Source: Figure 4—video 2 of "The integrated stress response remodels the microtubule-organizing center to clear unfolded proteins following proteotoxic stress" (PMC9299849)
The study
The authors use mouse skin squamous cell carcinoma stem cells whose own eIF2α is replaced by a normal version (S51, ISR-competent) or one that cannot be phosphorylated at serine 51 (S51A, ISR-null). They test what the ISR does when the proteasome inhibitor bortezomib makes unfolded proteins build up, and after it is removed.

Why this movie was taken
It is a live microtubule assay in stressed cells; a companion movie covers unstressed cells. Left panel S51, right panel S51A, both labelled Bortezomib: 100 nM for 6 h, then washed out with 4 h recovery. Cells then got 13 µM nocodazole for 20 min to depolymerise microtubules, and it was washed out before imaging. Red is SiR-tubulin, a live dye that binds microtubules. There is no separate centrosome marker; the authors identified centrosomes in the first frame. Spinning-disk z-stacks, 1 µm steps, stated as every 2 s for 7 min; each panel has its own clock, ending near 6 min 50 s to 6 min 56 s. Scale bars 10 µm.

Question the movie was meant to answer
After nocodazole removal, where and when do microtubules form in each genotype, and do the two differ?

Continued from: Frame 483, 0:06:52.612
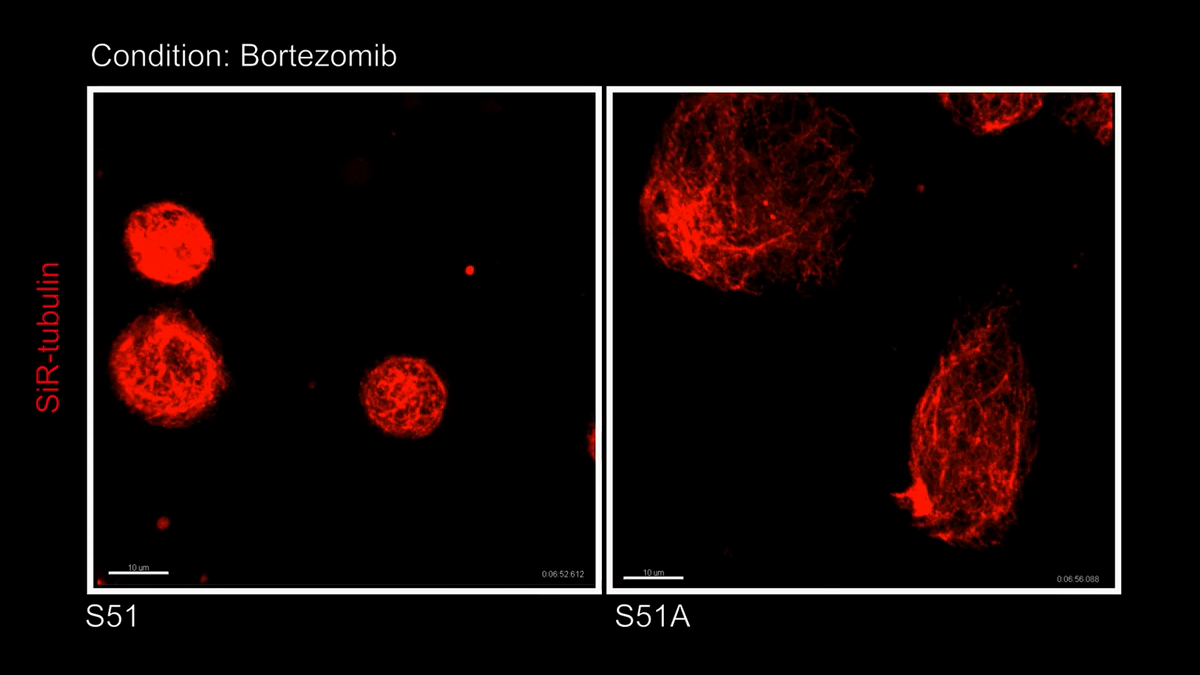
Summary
Nocodazole stops free tubulin from polymerising. After washout, dimers assemble from centrosomes, other nucleation sites or surviving microtubules. At 0:00, S51 cells hold almost no polymer beyond compact, probably centrosomal foci, whereas S51A cells already contain scattered, curved filaments. By about 0:48, S51 cells regrow polymer around their foci and in peripheral patches. By 1:40 all three take part, and by 3:31 networks span them, with strands probably bending along the cortex and passing over or under the nucleus. Two S51 cells level off between about 5:10 and 6:00; the third keeps brightening, partly saturated.

S51A cells dim slightly until about 0:48, gain slowly from about 1:00, and by 3:31 grow at a relative pace close to that of S51, continuing to the end without forming an aster at their foci. The lower S51A cell's margin draws in from about 3:30, and from about 6:00 it rapidly withdraws its extension, crowding microtubules into a knot by 6:52. Both genotypes can therefore polymerise tubulin after bortezomib, but they differ in starting polymer, early pace and layout.

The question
The movie answers it partly. Timing differs clearly: from 0:48 to 1:40 S51 signal roughly doubles or nearly triples while S51A gains 20-40%; by 3:31-4:24 the relative rates are similar. Location is less clear. At 1:40, S51 polymer concentrates near the foci, consistent with centrosomal nucleation, but peripheral pieces appear too and no clear radial aster is resolved. S51A filaments at 0:00 and 1:40 mostly do not radiate from foci; the lower cell gains a faint cloud beside its focus, so centrosomal growth there looks weak and delayed rather than absent. The unstressed companion movie sharpens this: cells of both genotypes start nearly bare and build bright radial asters at their foci by about 2:00. The early filaments and missing asters of S51A are therefore not fixed features of the genotype but accompany bortezomib recovery. Without a centrosome marker, plus-end tracking or frames before washout, origin remains inferred, and only a few cells of differing shape are compared.

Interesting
1. Stressed S51A cells contain filaments at the first time point, unlike unstressed S51A cells. They may retain drug-resistant microtubules, or may have regrown before imaging. In other cells, loss of the eIF2α kinase PERK stabilises non-centrosomal microtubules (PMC12548782), so failed eIF2α phosphorylation might do the same here. I am confident of the filaments but not their cause. Fixing cells still in nocodazole, staining acetylated and detyrosinated tubulin, and repeating without SiR-tubulin would test this.

2. The lower S51A cell withdraws its extension about 15 µm after 6:05, fast and then slowing. This could be adhesion failure under actomyosin tension, perhaps raised by GEF-H1: in other cells nocodazole, and also taxanes, activate RhoA through it (PMC13751295), and SiR-tubulin is taxane-derived. The retraction is clear, but it is one cell and the mechanism is a guess. Imaging paxillin and myosin, with ROCK inhibition or GEF-H1 knockdown, would test it.

3. Stressed S51 cells are compact and round (about 14-19 µm), whereas S51A cells are widely spread. In the unstressed movie both genotypes are spread, so rounding is not fixed by genotype. The ISR might alter adhesion during recovery, or these cells might simply be unrepresentative; confidence is low. Blind measurement of spread area across many cells, plus regrowth on micropatterns that equalise shape, would separate adhesion from microtubule effects.

